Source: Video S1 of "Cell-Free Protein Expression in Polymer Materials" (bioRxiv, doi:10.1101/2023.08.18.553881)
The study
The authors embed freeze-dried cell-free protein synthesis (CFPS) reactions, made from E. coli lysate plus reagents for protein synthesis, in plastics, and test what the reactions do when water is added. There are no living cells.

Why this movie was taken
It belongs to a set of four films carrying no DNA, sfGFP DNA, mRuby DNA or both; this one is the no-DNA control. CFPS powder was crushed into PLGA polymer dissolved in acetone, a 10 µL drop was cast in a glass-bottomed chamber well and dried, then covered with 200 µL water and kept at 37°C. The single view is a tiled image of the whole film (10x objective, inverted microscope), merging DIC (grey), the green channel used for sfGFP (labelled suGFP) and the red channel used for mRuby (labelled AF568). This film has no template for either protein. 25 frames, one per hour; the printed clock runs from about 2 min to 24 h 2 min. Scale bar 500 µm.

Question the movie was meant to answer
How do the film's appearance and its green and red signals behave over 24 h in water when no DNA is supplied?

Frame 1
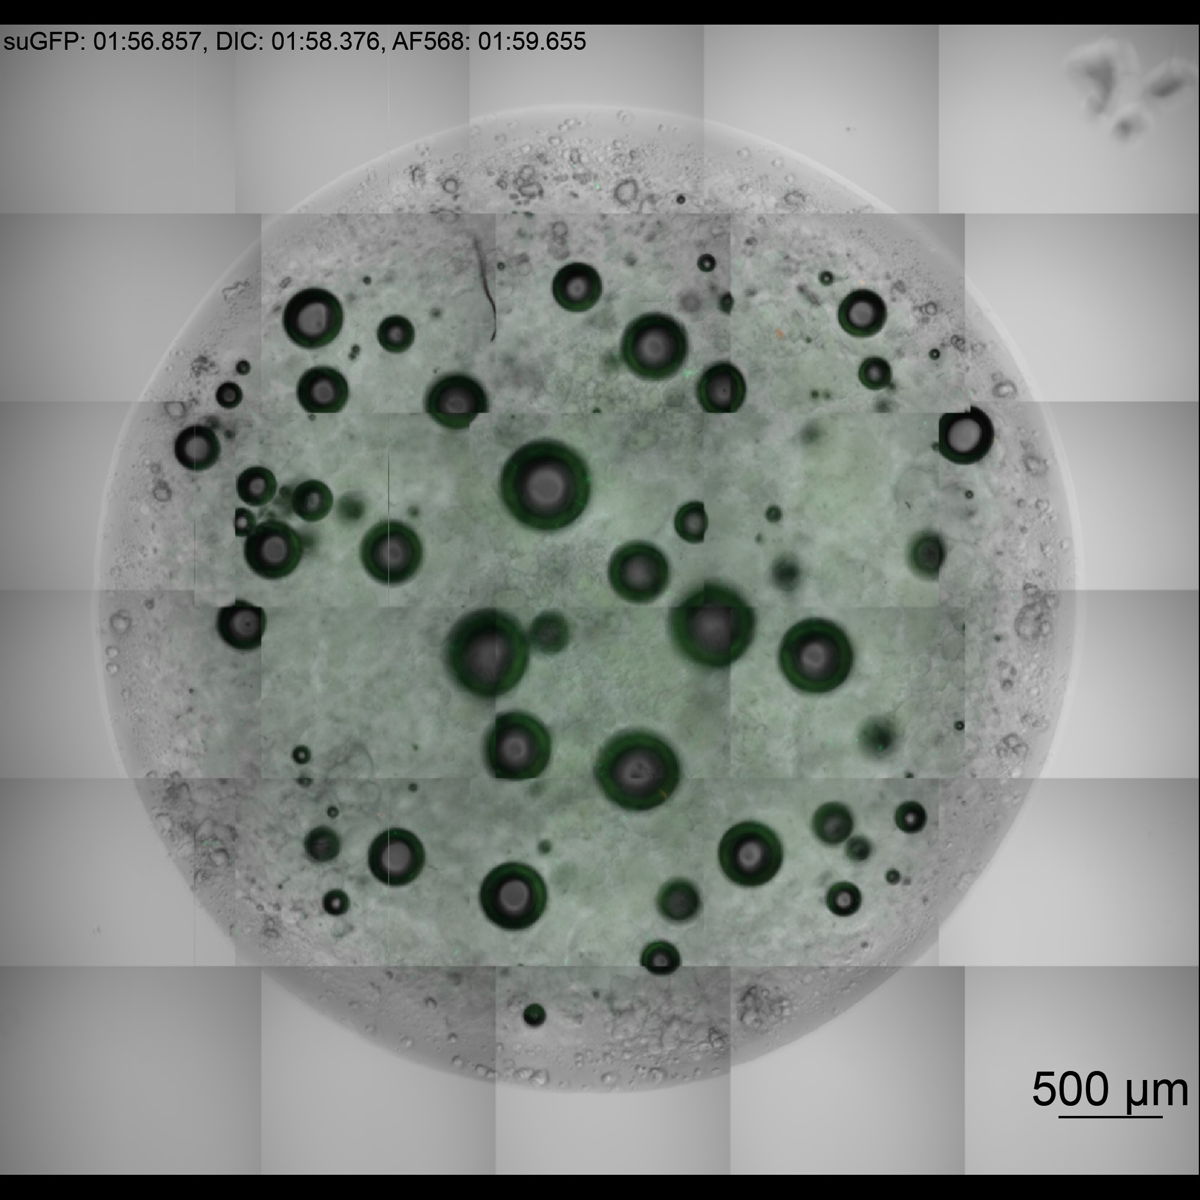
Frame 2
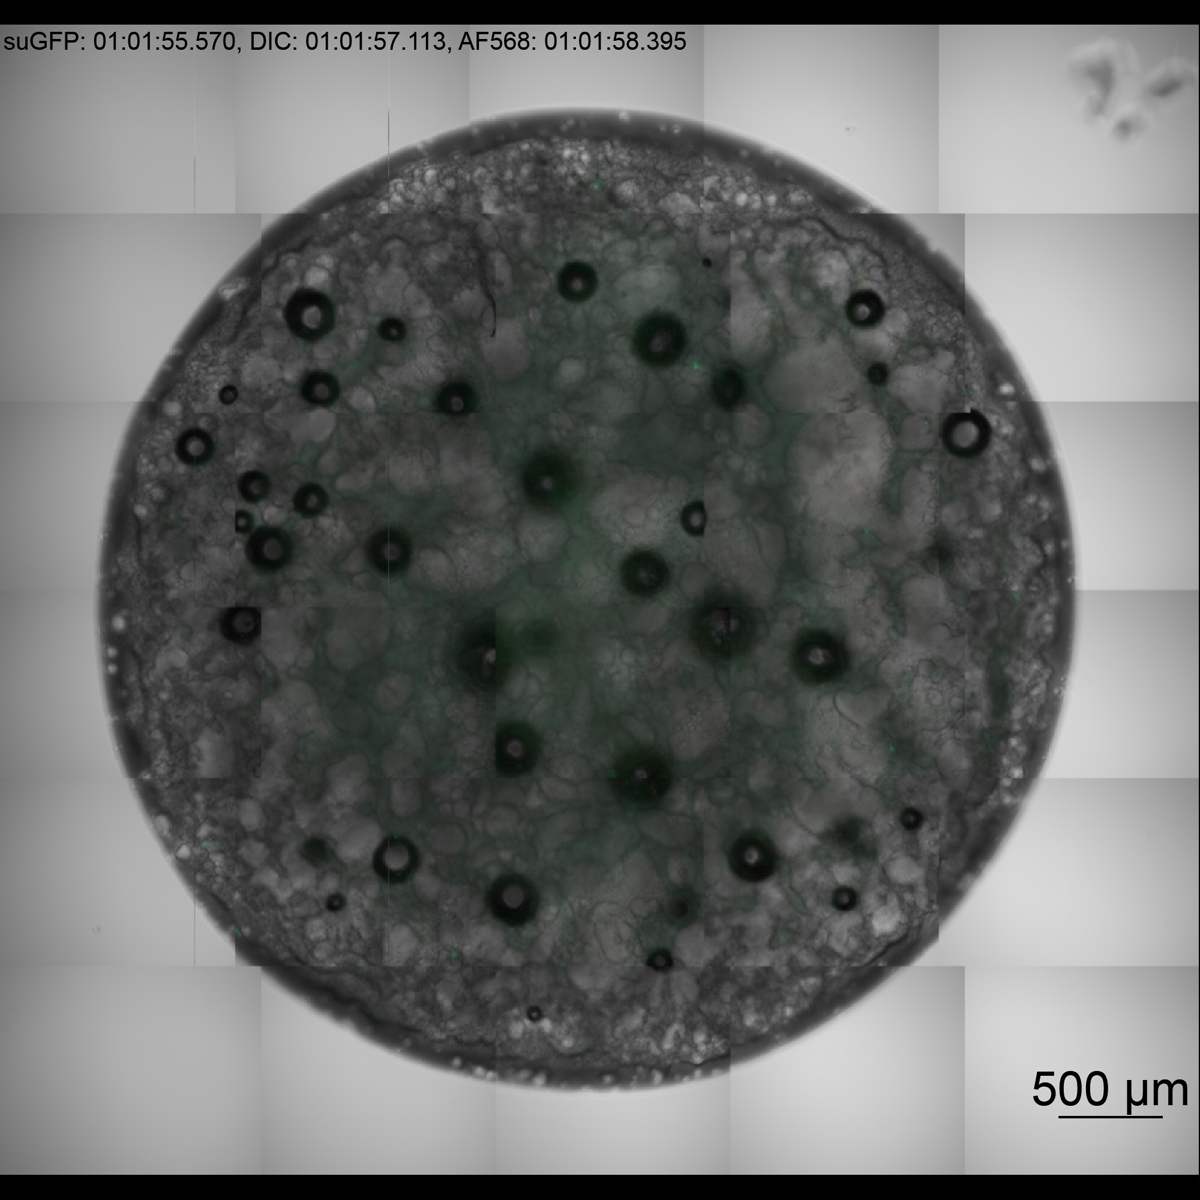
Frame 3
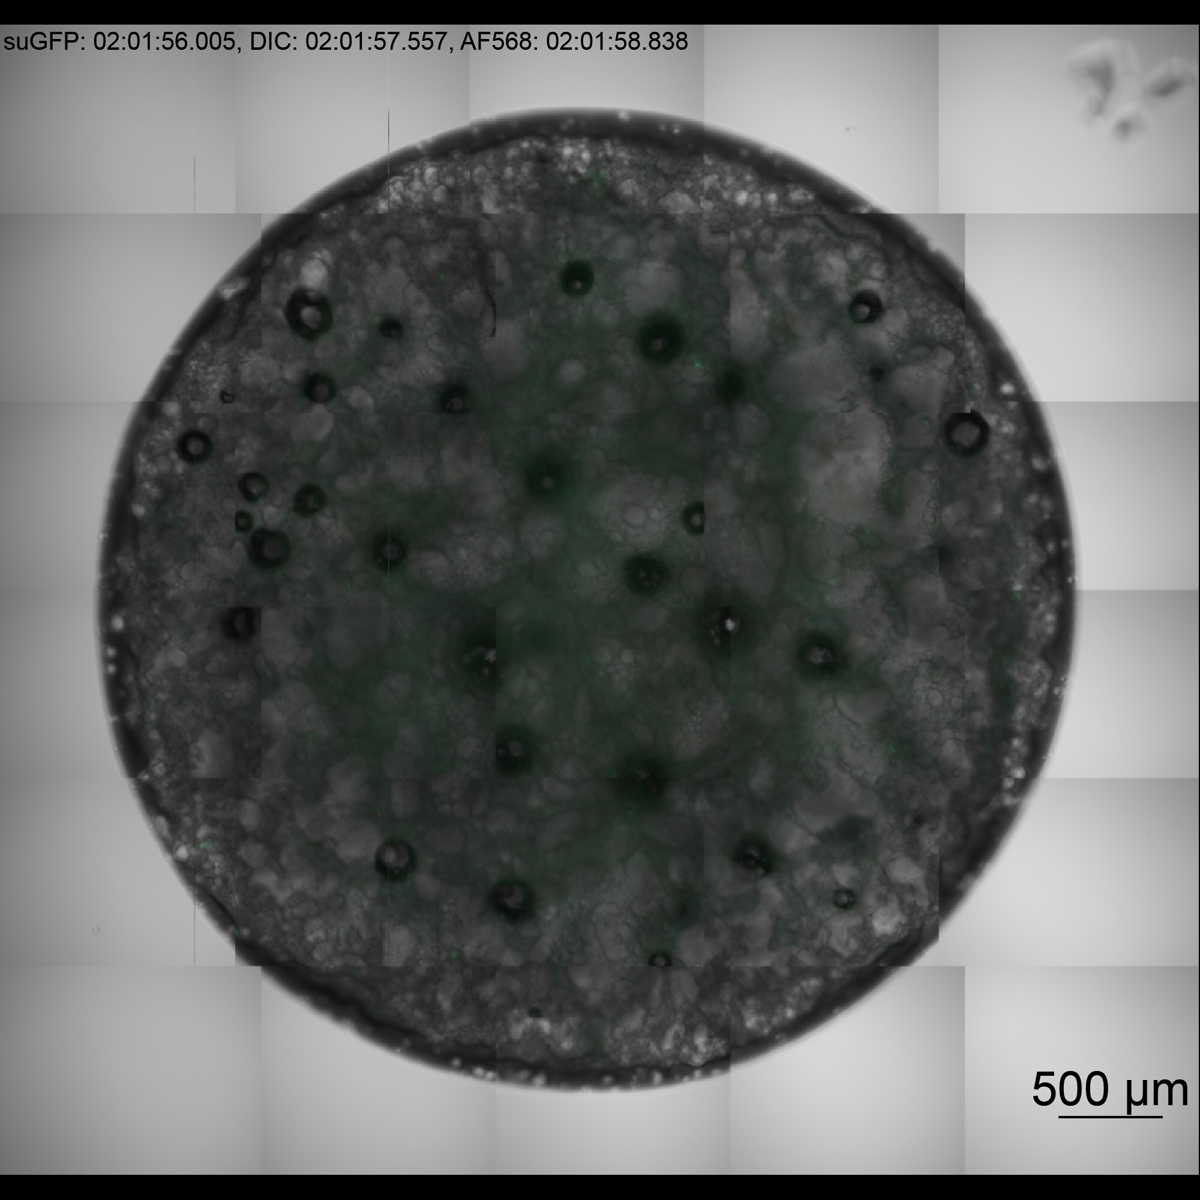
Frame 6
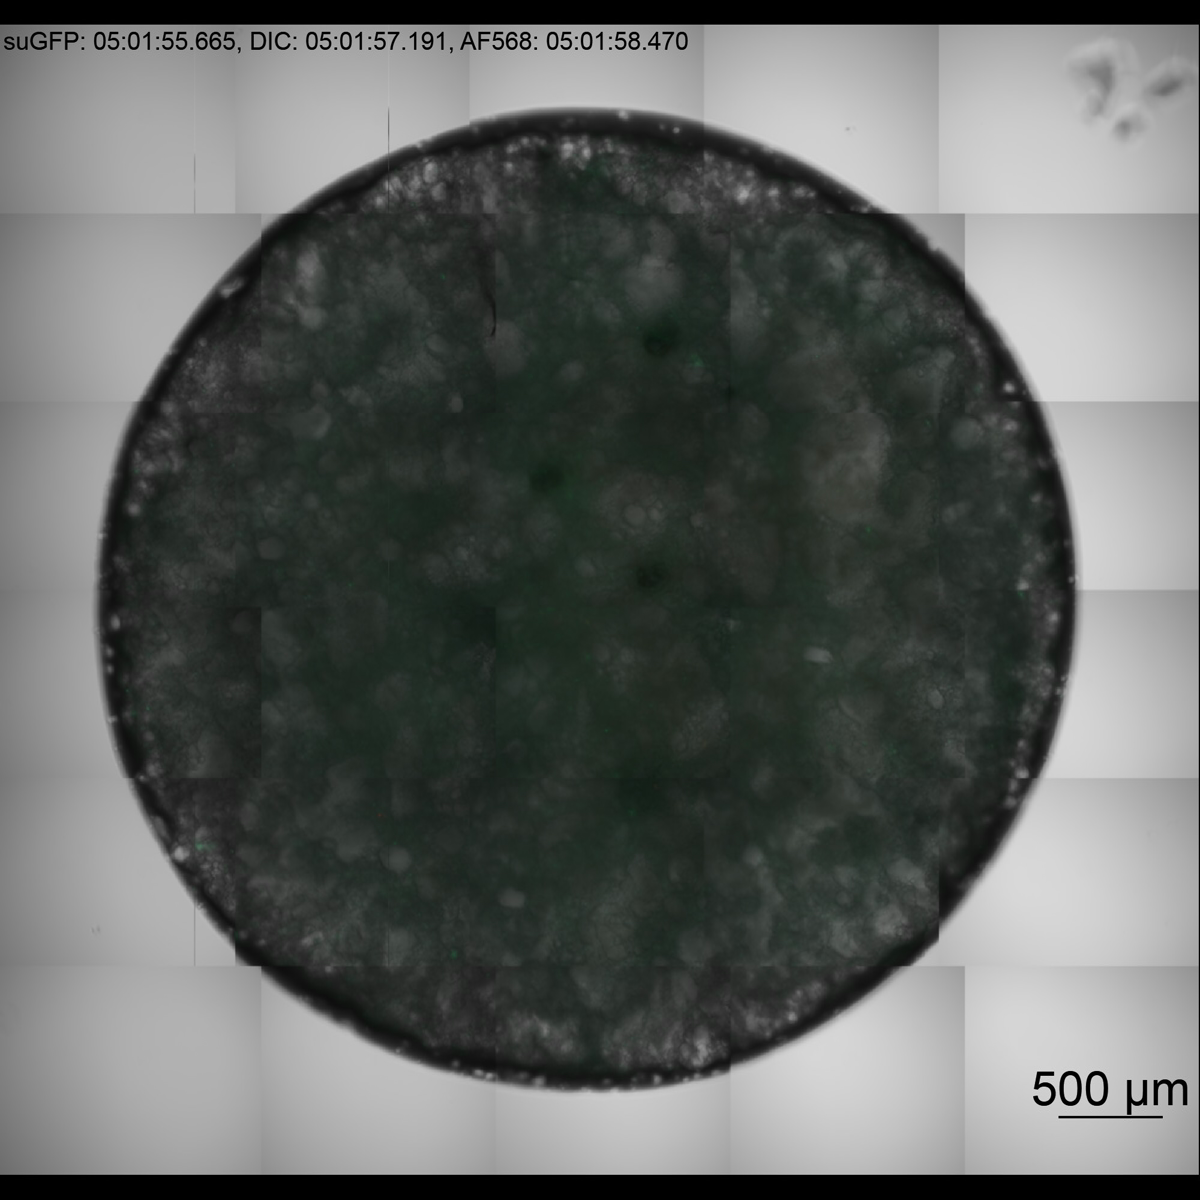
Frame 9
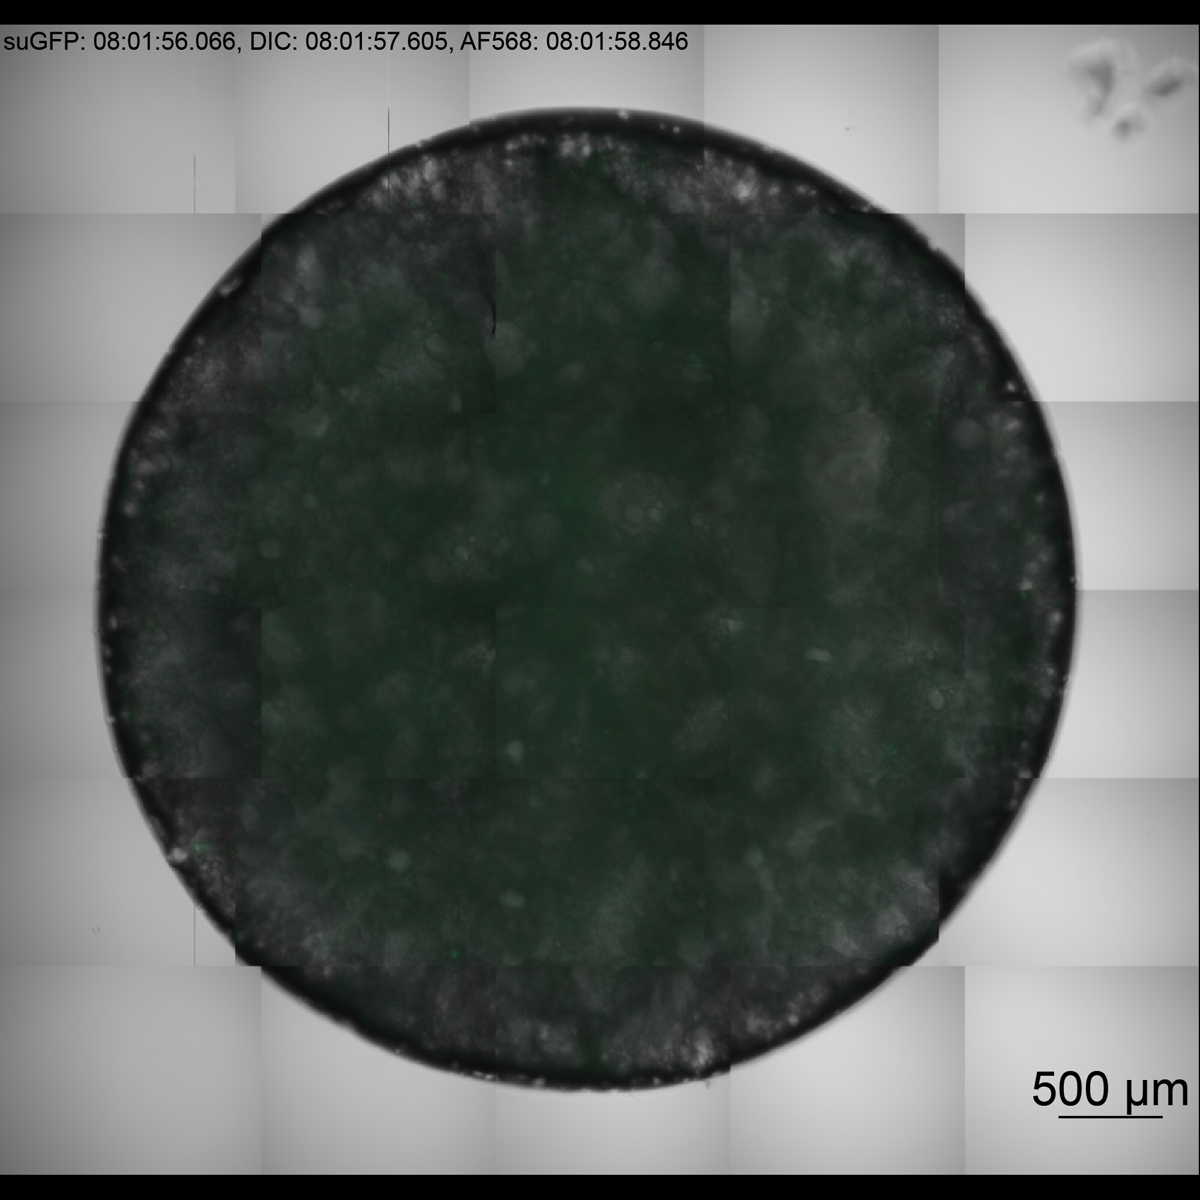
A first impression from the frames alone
Template-free sfGFP-channel background is U-shaped: it falls on wetting, recovers fastest at 8-11 h, then nearly levels. Seen: the core haze is strongest at 2 min, weak at 1-3 h, climbs most between frames 9 and 12, then levels with a late drift, while the rim stays dark. The control has no template, so a featureless background was expected. Known: flavins emit in this band and are bright when oxidised. Inference: rehydrated lysate enzymes may first reduce flavins and consume oxygen, then let them reoxidise as energy substrates run out, so the background could act as an unplanned clock of cell-free metabolism. Alternatives are scatter (especially for the first-hour fall), leaching, polymer autofluorescence and trace sfGFP template.

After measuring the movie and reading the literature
Green glow returns in plastic lacking reporter DNA
A plastic film of freeze-dried bacterial extract with no reporter gene loses part of its green glow within an hour of wetting and regains it in a burst at about 8 to 11 hours; the authors plot the dip and rise without comment, and its chemical cause is unknown.

No test of the chemistry is possible from these movies: there is no spectrum, oxygen trace, or killed-lysate or lysate-free fluorescence control. What follows separates what is seen from what is guessed.

The no-DNA film holds E. coli lysate but no gene for either reporter, so its green channel should be quiet. It is not. After separating the merged colours, core green falls from 19.6 to 8.5 display units in the first hour, creeps to 12.5 at 7 h, jumps to 23.7 by 11 h, then drifts to 26.3. The fastest gains are 3.4-3.8 units per hour against 0.05 units of scatter, and all 51 regions of the film re-accelerate, median 8.5 h. The reader's observation holds, except that the rim also brightens slowly.

The two limbs of the U behave differently. In the first hour transmitted light halves and red falls about as much as green in 3 of 3 single films. Lysate flavins should not produce a matching red fall, so whitening of the wetted plastic or loss of material explains it better. The movie's black level exaggerates it: colour is cut to zero outside the film, while raw sums in sfGFP films drop only by about a quarter.

The later burst is green-selective in S1. It recurs at the same hours in S3 (52 of 52 regions) and about 3 h later in the double-drop S4 (29 of 30 regions of the mRuby half). It is not seen in S2 (2 of 49); spiking S1's burst into S2 shows that one of equal size would be visible, but one half as large would not. That argues against a lamp fault, and also means the burst is not shown for every film. Trace sfGFP fits poorly, because real sfGFP gains fastest at 3-5 h.

Flavins are the likeliest fluorophore, since green E. coli autofluorescence is tied to them and they are bright when oxidised. Reoxidation as metabolism runs down suits the delay and the lag in the larger film. Against it, sfGFP, which needs oxygen, matures from 2 h; local mRuby onset does not follow the burst; and the outermost ring is not the earliest. Flavin release or conversion fits about as well.

The paper already plots the curve. Fig 3E shows no-DNA films dipping at 1 h, recovering by about 8 h and ending above the start, n=3, while the text says they show no increase. The enlarged Fig S5 replicates agree but are too sparse to show a burst. Only the separate green burst and its delay in S4 are added here.

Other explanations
1. Flavin release or conversion (protein-bound flavin freed, or FAD cut to brighter FMN or riboflavin), perhaps helped by PLGA acid. For: no template needed, green-selective, delayed. Against: a 3 h switch-like burst needs a trigger. About 25%. Untested.
2. Trace sfGFP template or carry-over. For: green-selective; absent as a separate burst in S2. Against: real sfGFP in S2 gains fastest at 3-5 h, whereas S1 and S3 accelerate only at 8-11 h; two separate inks would need the same contamination. About 12%.
3. Microbial growth in a non-sterile film. For: timing. Against: water around the film stays uncoloured and looks clear, and the burst stops abruptly. About 10%. No culture was made.
4. Instrument event (lamp, stray light, re-exposure). Against: S2 shows no S1-sized jump, which the spike-in shows would be visible; gain differs across the film; S4 bursts about 3 h later, and its clock offset suggests (does not prove) the same run. About 3%.
5. Changing optics or focus. Against: smooth DIC, flat red in S1. About 7% for the burst, but leading for the first-hour fall.
6. PLGA autofluorescence or chemical browning. May contribute to the late rise in both colours after about 14 h; poor fit to the burst. About 5%. The remainder, about 13%, is unassigned.

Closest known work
Nearest: source preprint 10.1101/2023.08.18.553881 (opened, passages, not in full). Fig 3E plots the same dip and rise in no-DNA films, unexplained. Left as new: the separation of a green-selective burst from the optical first-hour fall, and its later timing in S4.
PMC6092379 (opened, passages): green E. coli autofluorescence rises under stress, attributed to flavins and matched to oxidised FAD. Same: fluorophore class, organism, colour. Differs: living cells needing new protein synthesis, not rehydrated lysate.
PMC9231254 (opened, passages): flavin autofluorescence used to follow a bacterial fermentation. Same: background as a metabolic readout. Differs: living cells.
PMC5986008 (not opened, abstract only): free flavin and NADH oxidase consume oxygen in Amphibacillus.
PMC8144436 (not opened, abstract only): external pH affects flavin lifetimes; relevant to the acid rival.
Searches for flavin or redox background in cell-free expression found no direct precedent; the open index is limited, so this is weak evidence of absence.

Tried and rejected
Raw G alone: DIC dominates it; unmixed instead.
Burst as DIC or focus effect: rejected (smooth DIC, flat red in S1).
Burst as lamp gain: rejected. Spike-in test: adding S1's burst to S2 gives a detectable re-acceleration; adding a half or a quarter does not. So S2 lacks an S1-sized burst but could hide an S3-sized one (about half).
Burst as red crosstalk: S1 has almost no red then; S3 52 of 52 and S4 mRuby half 29 of 30 regions hold under both red colour estimates. Burst size there remains uncertain.
mRuby onset as an oxygen reporter: no block-by-block link in S3 (partial rho 0.05, p=0.31, n=367). Weak test, since red onset barely varies (9.7-10.6 h) and mRuby is slow in solution too (Fig S1).
First-hour flavin reduction: not needed, since red falls equally; cannot be excluded as a minor part.
Not possible here: spectrum, lifetime, oxygen, killed or lysate-free films.

